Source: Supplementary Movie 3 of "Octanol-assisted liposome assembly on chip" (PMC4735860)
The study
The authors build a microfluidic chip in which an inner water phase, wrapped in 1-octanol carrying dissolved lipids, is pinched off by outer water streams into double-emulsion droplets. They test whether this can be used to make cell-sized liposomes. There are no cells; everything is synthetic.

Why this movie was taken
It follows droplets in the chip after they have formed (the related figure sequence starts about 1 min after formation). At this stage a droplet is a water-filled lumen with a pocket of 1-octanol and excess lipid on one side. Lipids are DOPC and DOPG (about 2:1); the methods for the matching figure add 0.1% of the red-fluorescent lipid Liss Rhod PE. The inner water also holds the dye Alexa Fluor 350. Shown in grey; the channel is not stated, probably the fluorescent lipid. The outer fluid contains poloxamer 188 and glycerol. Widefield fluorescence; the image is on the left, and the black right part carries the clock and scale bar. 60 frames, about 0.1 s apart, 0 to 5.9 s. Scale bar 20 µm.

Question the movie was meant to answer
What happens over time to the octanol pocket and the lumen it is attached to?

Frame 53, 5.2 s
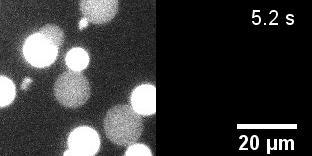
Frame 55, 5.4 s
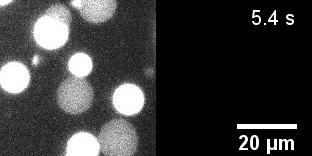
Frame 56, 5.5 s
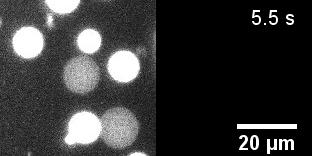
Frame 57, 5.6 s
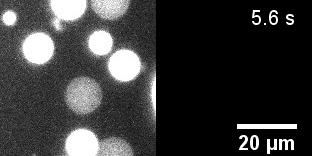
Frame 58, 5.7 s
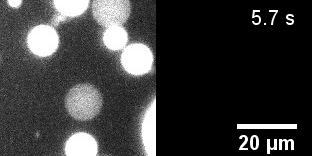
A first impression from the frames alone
The octanol pocket comes off within about 0.1 s, during a lurch of the surroundings, and leaves an intact lumen. Seen: pocket and lumen are just touching at 5.4 s, show a gap of about 1.5 µm at 5.5 s and about 8.5 µm at 5.6 s. The lumen stays round and about 12 µm wide, with no visible burst or tether. Neighbouring bodies jump in the same interval, and lumens and most octanol spheres then move in different directions. Known: dewetting gathers the solvent into a pocket, and shear can help remove it. Inference: slow thinning brought the junction to its limit and flow broke the remainder, with light octanol probably riding at a different height from the lumen. The background does not say what triggers release.

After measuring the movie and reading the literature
Octanol pocket leaves liposome, already in the paper
One octanol droplet clearly parts from its liposome between 5.4 and 5.6 s, as the paper's own figure shows, but the sudden "lurch" is largely a shift of every body in the picture and there is no proof that it caused the parting.

What cannot be settled comes first: one release is followed, with no stopped-flow control, stage record or side view, so its cause is untested.

The parting itself is real. Fitted discs touch within about a pixel at 5.4 s, are 1.8 µm apart at 5.5 s and 8.7 µm at 5.6 s. The lumen stays near 12 µm wide with steady brightness (173-176), and no tether or burst shows at high gain. The exact moment is open. The gap is already about zero from 4.8 s, and in 17 of 18 frames tested the junction is no brighter than overlapping glare. The pair may have hung by an unseen neck or may only have been in contact. That brightness test has no positive control.

The lurch is in the image. The lumen jumps 21 px twice, against at most 8 px before, and all 7 tracked bodies move the same way in the first jump. Seen from the lumen, 2 of 3 fast octanol spheres pass without a pulse, at speeds rising from about 3 to 5-6 µm per frame. The third speeds up and slows again, and so does a neighbouring lumen, so a small flow change is not excluded. Bodies do part in different directions, but not cleanly by kind: 3 of 4 octanol spheres outrun the lumen, the fourth stays with it, and earlier in the movie lumens passed just as fast.

Two readings stay close. Ordinary drift may have broken the last attachment (about 50%): the freed pocket soon moves at 5-7 µm per frame, like nearby octanol. Or dewetting had already finished and flow only carried two free bodies apart (about 40%): another octanol sphere kept touching a lumen while sliding round it, then left, so contact need not mean attachment. A sudden pulse is less likely. Octanol riding higher is inference. Slow thinning is doubtful too, because the overlap shrank and recovered once as a sphere passed, as rolling would do.

The source paper already shows the event: Figure 2c prints this droplet at 5.4, 5.5 and 5.6 s, and the text credits energy minimisation plus shear. Later work describes counter-flows pulling pocket and liposome apart with 17-65 pN; another study finds that higher shear slows octanol dewetting. None of 5 other movies captures a release. What is left is a caution: the lurch is largely a shared image shift and should not be read as the trigger.

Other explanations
1) Dewetting finished by itself, at or before 4.8-5.4 s, and flow only carried two free bodies apart (about 40%). FOR: zero gap and no excess junction brightness from frame 49; a neighbouring sphere kept contact while sliding round a lumen; the paper's main account is energy minimisation. AGAINST: pair held for 0.7 s while octanol nearby drifted past.
2) A sudden flow pulse broke the neck (about 8%). FOR: image jump at frames 55-56; right octanol and lower lumen speed up relative to the central lumen at that time. AGAINST: left and upper octanol show no pulse. A rigid image shift exerts no force; whether the shift is stage or fluid cannot be told without a wall in view.
3) Splice or lost time (about 2%). AGAINST: relative paths of neighbours continue; Figure 2c prints the same times.
Slow thinning is also uncertain: fitted overlap went from -2.6 (frame 9) to -0.85 (12) and back to -2.7 µm (18) as an octanol sphere passed. Seen once; rolling out of plane is the simpler inference, untested.

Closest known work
PMC4735860 (opened): nearest; same droplet, same times, same dewetting-plus-shear account. Left over: only neighbour speeds and the image jump.
PMC13014223 (opened): nearest mechanism; opposite flows at two heights pull oil pocket and liposome apart, last step not spontaneous, tethers, 17-65 pN. Differs: hexanol/paraffin oil, evaporation flow.
PMC13102286 (opened): 1-octanol, DOPC/DOPG; faster flow and higher shear slow on-chip dewetting, which counts against shear as a simple trigger.
PMC7322398 (opened): octanol method; separation put down to surface tension plus shear; pocket seen on top of the vesicle.
PMC8609574 (opened): downstream removal of octanol droplets.

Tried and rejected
Claims withdrawn on rechecking: (a) that octanol and liposomes form two velocity classes: bottom octanol fails it, and early lumens moved just as fast; (b) that a second contact parting repeats the event: that sphere was sliding round the lumen; (c) that the bottom octanol was held by a lumen: centre spacing was 15.2 µm and falling, with contact only from about frame 55.
Bridge test found no excess brightness, but saturation weakens it and it has no positive control on a known thin neck. Lumen brightness wanders from 198 to 157 to 190 over the movie, so it excludes only an abrupt loss at release. Edge-tracing scripts failed and were replaced. Frame-14 fit is contaminated by a touching sphere, and bodies cut by the frame edge are less accurate. The automatic tracker also picked up the central pocket as two short octanol tracks; these were ignored.

